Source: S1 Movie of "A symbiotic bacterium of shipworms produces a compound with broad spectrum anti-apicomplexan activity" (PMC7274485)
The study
The authors take tartrolon E (trtE), a compound made by the shipworm gill symbiont Teredinibacter turnerae, and test what it does to Toxoplasma gondii and other apicomplexan parasites, and to their host cells.

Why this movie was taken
It follows live infected cells during exposure to trtE; a companion movie shows vehicle (DMSO) treatment. Human foreskin fibroblasts in a glass-bottom dish were infected with T. gondii RH strain (GFP/luciferase line) for 24 hours, then given 24 nM trtE. Inside host cells the tachyzoites live in parasitophorous vacuoles. Single grayscale panel, transmitted light (the methods say phase contrast); no fluorescence channel is shown. Imaging began one hour after trtE was added, one image every 5 min. The printed clock runs from 00:00 to 18:00, which with 217 frames at 5 min fits hours:minutes; the methods state 12 hours, so the total length is inconsistent. No scale bar is visible.

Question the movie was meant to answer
Do the intracellular parasites, their vacuoles and the host cells change in trtE, and if so how and when?

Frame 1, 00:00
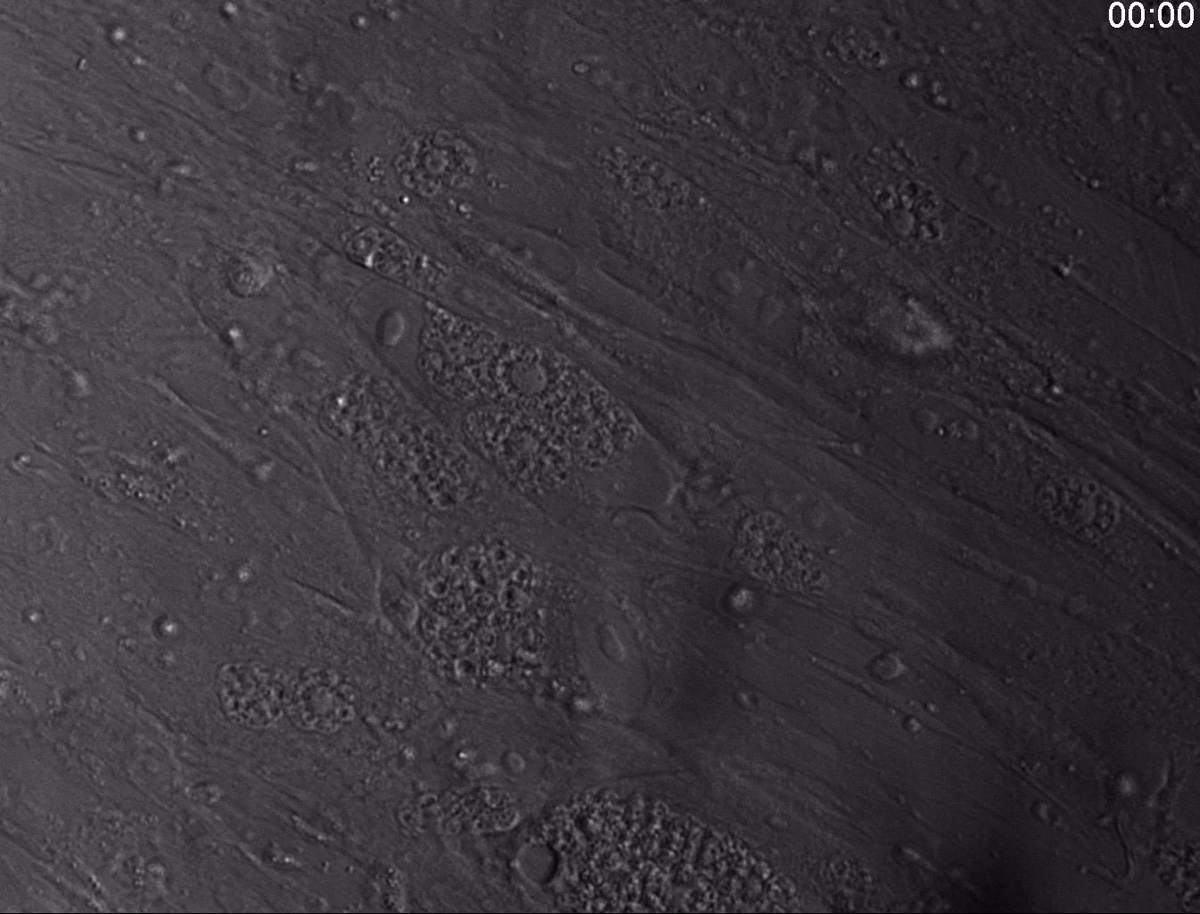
Tachyzoites of *T. gondii* are growing here inside a confluent sheet of human fibroblasts, long, flat, aligned cells in which a few oval nuclei with nucleoli can be seen. Normally each parasite invades within its own parasitophorous vacuole, whose membrane resists fusion with host lysosomes and lets small nutrients through. There it divides by building two daughters inside the mother, in RH about every 6 to 8 hours, until the brood breaks out, killing the host cell, and invades neighbours.

After 24 hours of infection, the coarse granular masses in many fibroblasts are probably vacuoles packed with parasites. The largest may be several adjoining vacuoles, since single vacuoles should usually hold fewer parasites. One of the paired vacuoles at the lower left is arranged radially around a clear centre, a rosette; in the large masses individual crescents are hard to make out, and some hold rounded bodies or smooth, clear inclusions. The companion vehicle movie resolves the teardrop tachyzoites of a rosette, so resolution alone does not explain this. TrtE has already acted for an hour, so without a pre-drug frame I cannot separate early damage from crowding.

The host cells remain spread and attached, and the masses are compact. The test is whether parasites continue dividing and exit, or stall, swell or disintegrate within their vacuoles, and whether the fibroblasts survive, which would suggest selectivity for the parasite.

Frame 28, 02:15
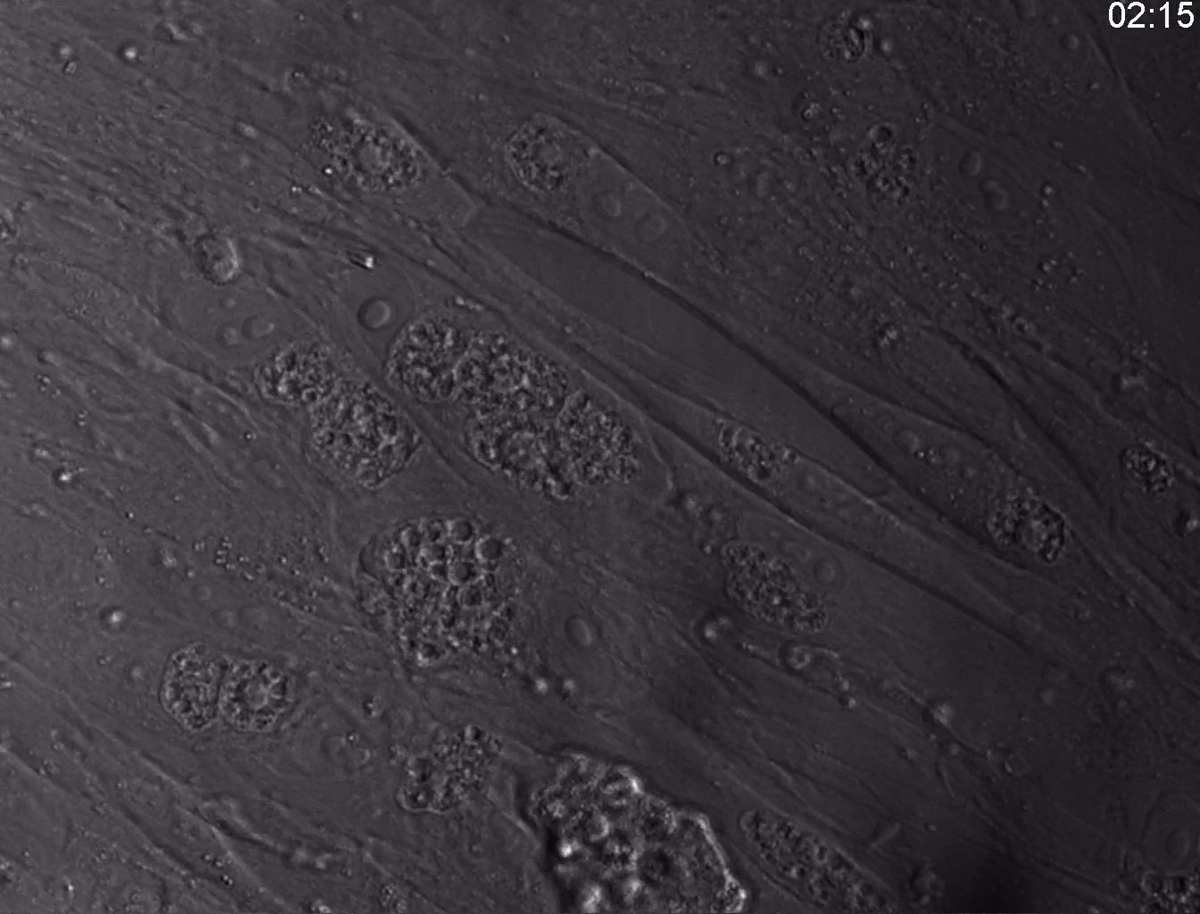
The parasites are now losing their normal organisation within some vacuoles, and one heavily infected fibroblast is collapsing. In the large mass at the centre of the sheet, smooth round bodies gradually enlarge, mostly along one edge. They are probably swollen tachyzoites, though dilated spaces in the vacuole could look similar. Boromycin, a related boron-containing macrolide, is a potassium ionophore (PMC4761863), so osmotic swelling is plausible, but in malaria parasites that activity was too weak to explain its killing (PMC8795978), and the movie cannot test it.

The most heavily loaded cell holds its shape until about 01:30, then contracts within about 25 minutes into a thick, refractile, globular mass. No crescents scatter from it. In the vehicle movie, released parasites stay on the sheet as loose crescents for more than two hours, so a quick escape between frames would probably still have left some here. This is host-cell collapse rather than normal egress.

The upper central mass now shows lobes, supporting several adjoining vacuoles, and the small brood beside the collapsing cell also becomes lobed. The lower-left rosette is still recognisable. A gap has opened between fibroblasts, but most remain spread with intact nuclei, so damage is uneven rather than general host toxicity.

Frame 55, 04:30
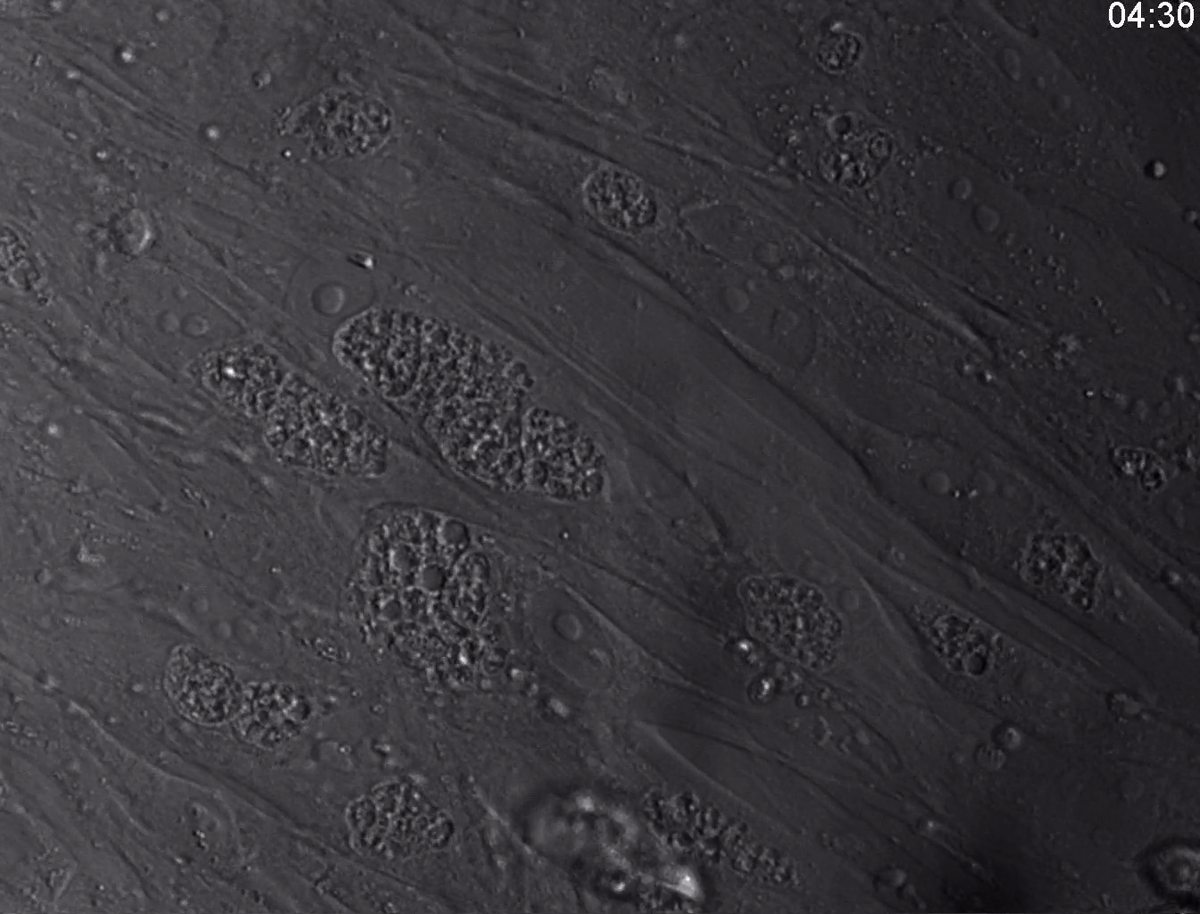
The parasites stay trapped and become more disorganised, while most host fibroblasts remain active. In the large central mass, the swelling becomes more uneven: a few smooth spheres persist from about 02:40 and stand out among smaller, irregular bodies. They could be grossly swollen tachyzoites or fluid-filled spaces left between dying ones. Similar round bodies now appear in some smaller vacuoles, and the left-hand paired vacuoles lose a rosette-like arrangement. Most vacuoles keep a defined outline, and no parasites visibly disperse. Little overall growth is apparent, but this interval is shorter than one RH division cycle, so arrest is not yet proven.

The fibroblasts close the earlier gap by migrating and spreading. One travels steadily along its neighbours, carrying its vacuole, so its motility machinery still works; this strengthens the case for selective damage. The collapsed cell blurs as it rises out of focus, probably detaching. At the lower right edge, another infected cell may be rounding up, so host survival is not universal.

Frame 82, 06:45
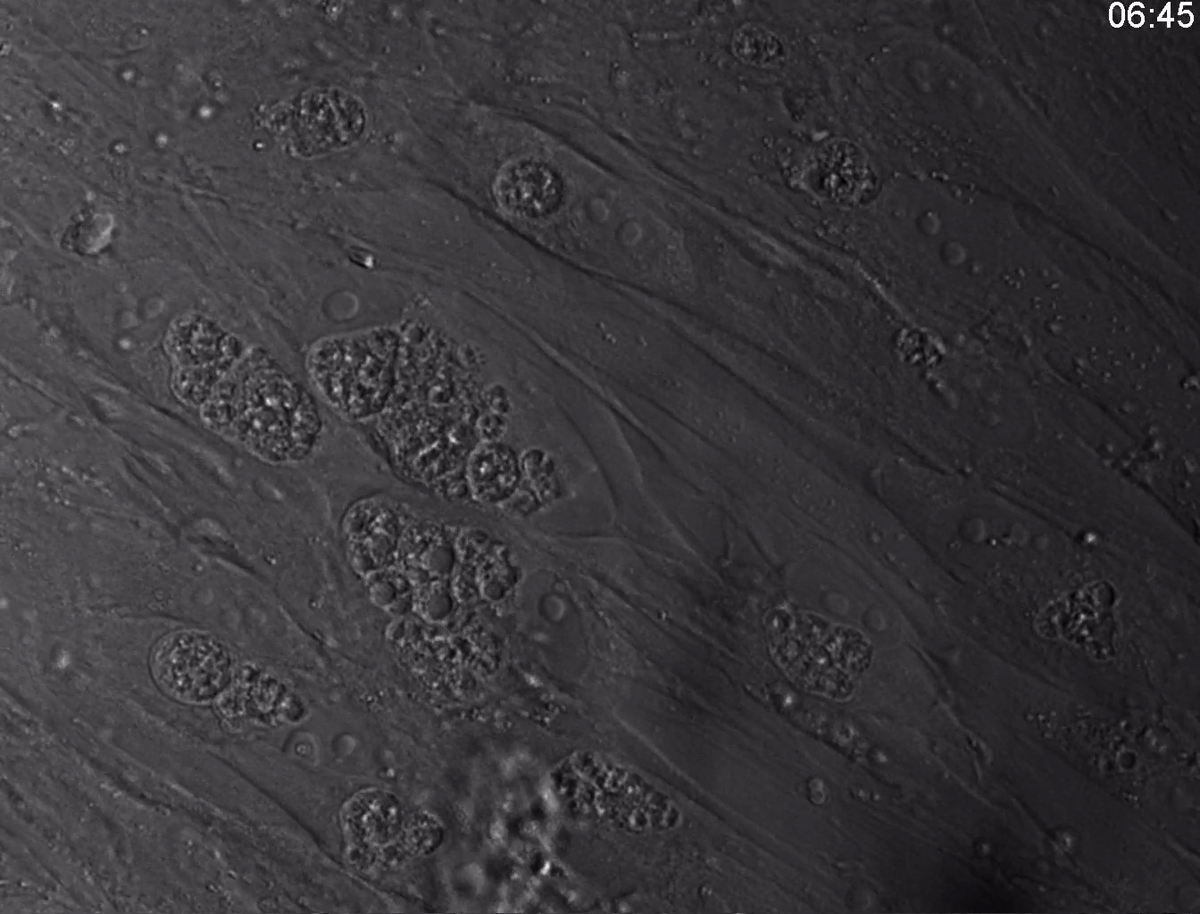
The parasites' vacuoles are now coming apart, so trtE damage is moving from individual bodies to the whole brood. The clearest case is the vacuole that its migrating fibroblast had carried toward the lower right. It is compact at about 05:10, then loses its boundary, and by 06:10 it is a loose scatter of granules with one or two smooth spheres. Neighbouring vacuoles stay sharp throughout, so this is real breakdown rather than focus, and no crescents leave it, so it is not egress.

The large upper central mass keeps a fairly even outline until about 05:40. Its far end then bulges into granular spheres beside a sharply ringed compartment, while a curved seam sets off a second smooth-walled compartment at the other end. These are probably adjoining vacuoles rounding as ordered parasites collapse, or fluid-filled vacuoles; both would fit osmotic swelling. The mass below splits into a lobe holding persistent smooth spheres and a fine-grained lobe, while a small vacuole above rounds from an oval.

About one RH division cycle has passed without obvious brood expansion, which favours arrest but does not prove it. Most fibroblasts stay spread with intact nuclei, and some still shift their vacuoles relative to neighbours. The suspected rounding cell left the field, so its fate is unknown.

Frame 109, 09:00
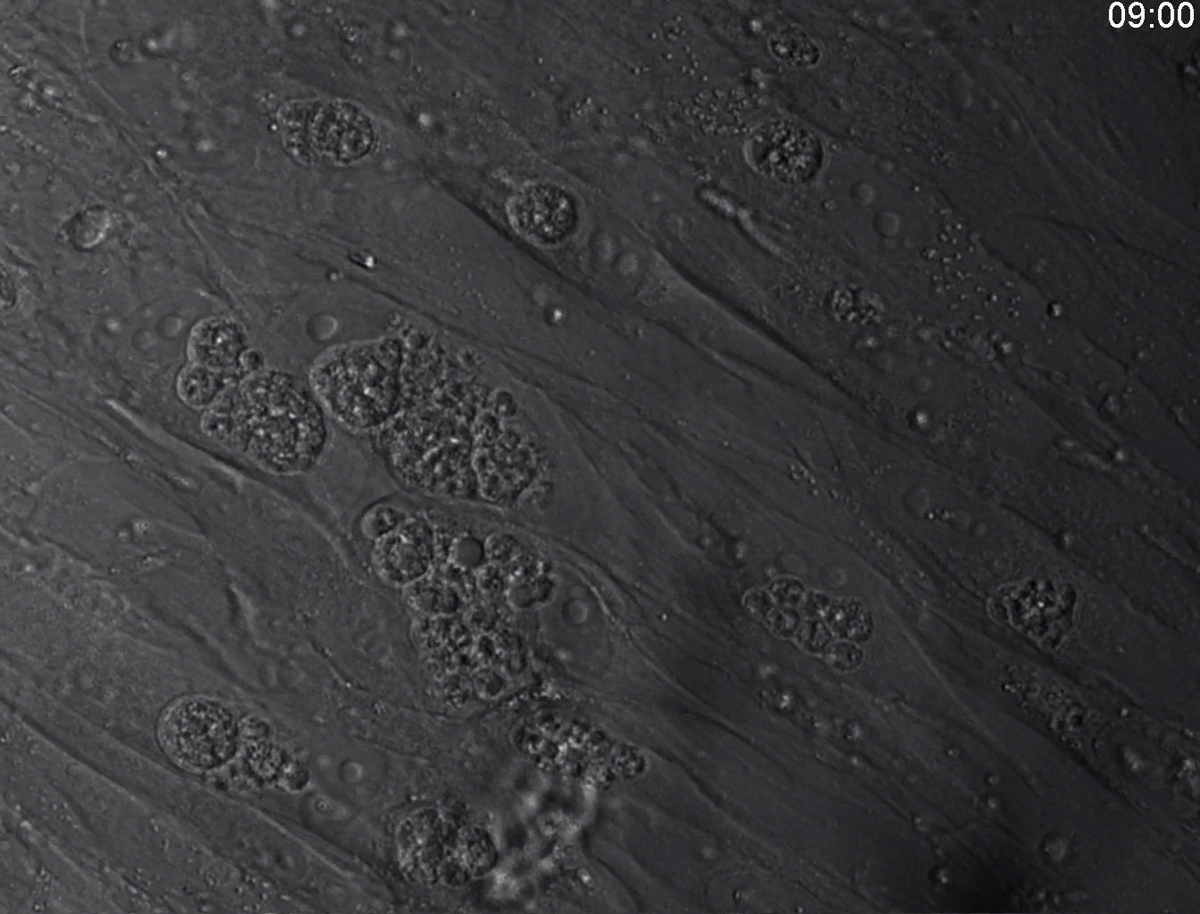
The parasites' broods keep degenerating inside their vacuoles, by separation in some places and loss of boundaries in others. At the far end of the upper central mass, the ringed compartment keeps its sharp wall until 07:40 and by 07:50 has given way to one broader, granular lobe, through merging, flattening or rupture. In the mass below, parasite material rounds into discrete balls. Of its two long-lived smooth spheres, one disappears between 08:45 and 08:50 while its partner stays sharp, which fits sudden rupture of a swollen body better than a change of focus. The left-hand pair and a vacuole to the right also break into rounded lobes.

About ten hours into trtE, longer than one usual RH cycle, no clear brood expansion or egress appears, strengthening the case for arrest. The granular remnant toward the lower right has not recovered, supporting breakdown.

Most fibroblasts remain spread. One at the upper right migrates with its nuclei and a rounding vacuole, so host motility outlasts parasite organisation.

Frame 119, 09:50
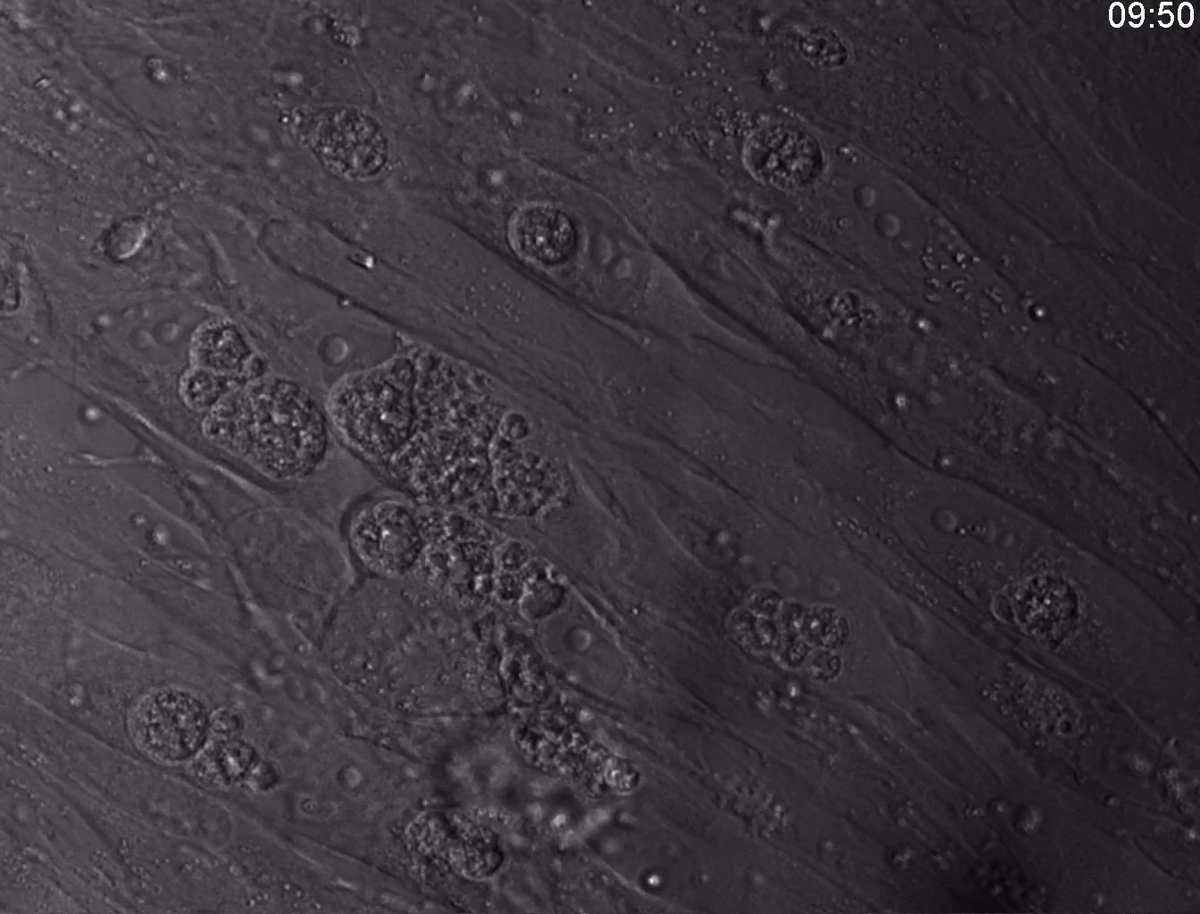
The infected fibroblast holding the lower central brood is now changing shape sharply and seems to be dragging its damaged vacuoles with it. Until about 09:15 the brood stays broad. Its lower lobe then narrows to a thin strand by 09:50, while the upper lobe stretches along the cell. Beside it, concave cell borders and a thin, finely granular area appear. This is probably the fibroblast withdrawing its cytoplasm by actomyosin contraction between remaining adhesions, perhaps opening a gap, though a neighbour's thin lamella spreading there could look similar. No crescents escape, so egress is unlikely, but some parasite material may have been lost as the lobe shrank.

The central smooth sphere fades between 09:15 and 09:25; rupture or movement out of focus could explain it.

The cell that collapsed at about 01:40 is still tethered below, a blurred, raised body that swings across between 09:30 and 09:45. Beneath its edge, the small vacuole at the bottom of the sheet begins to come apart: one half loosens into granules while the other stays a smooth, round compartment.

Elsewhere, the vacuoles at the upper left and far right become rounder without expanding, consistent with stalled, disorganised broods, and most fibroblasts stay spread.

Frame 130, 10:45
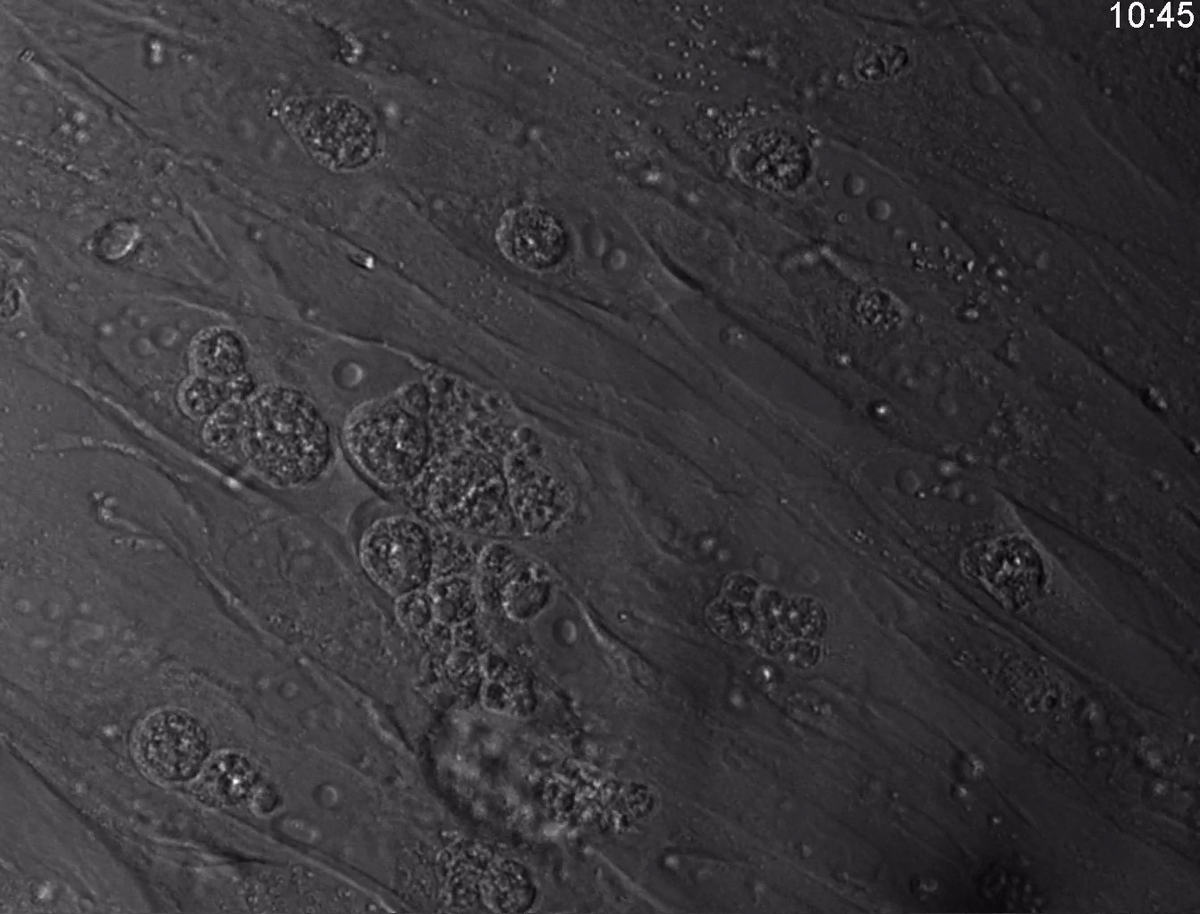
The infected fibroblast's contraction is ending with its damaged vacuoles gathered into rounded packets. At 10:00 the thin area beside the brood briefly wrinkles and carries coarse granules. Its concave borders are gone by about 10:20, leaving a smooth sheet with a few scattered granules. Probably the last adhesions on that side released and the cytoplasm recoiled while a neighbour's lamella covered the space. A nucleus with its nucleolus, probably this host's own, still lies flat beside the brood, so the cell has not detached. The stretched parasite material then shortens into separate lobes, one part beside the main brood and another against the blurred, raised body of the fibroblast that collapsed in the first hours. No crescents emerge, so this still looks like brood fragmentation rather than egress.

The vacuole at the bottom of the sheet stays half dispersed, with loose granules around one smooth, round compartment, so that loss of boundary has lasted. In the upper central mass, another compartment rounds up with a clear boundary by 10:45, without obvious growth of the whole.

Elsewhere, fibroblasts stay spread and still shift their vacuoles. The vacuole at the far right moves as a pointed host-cell edge appears beside it, so host contractility persists around disorganised parasites.

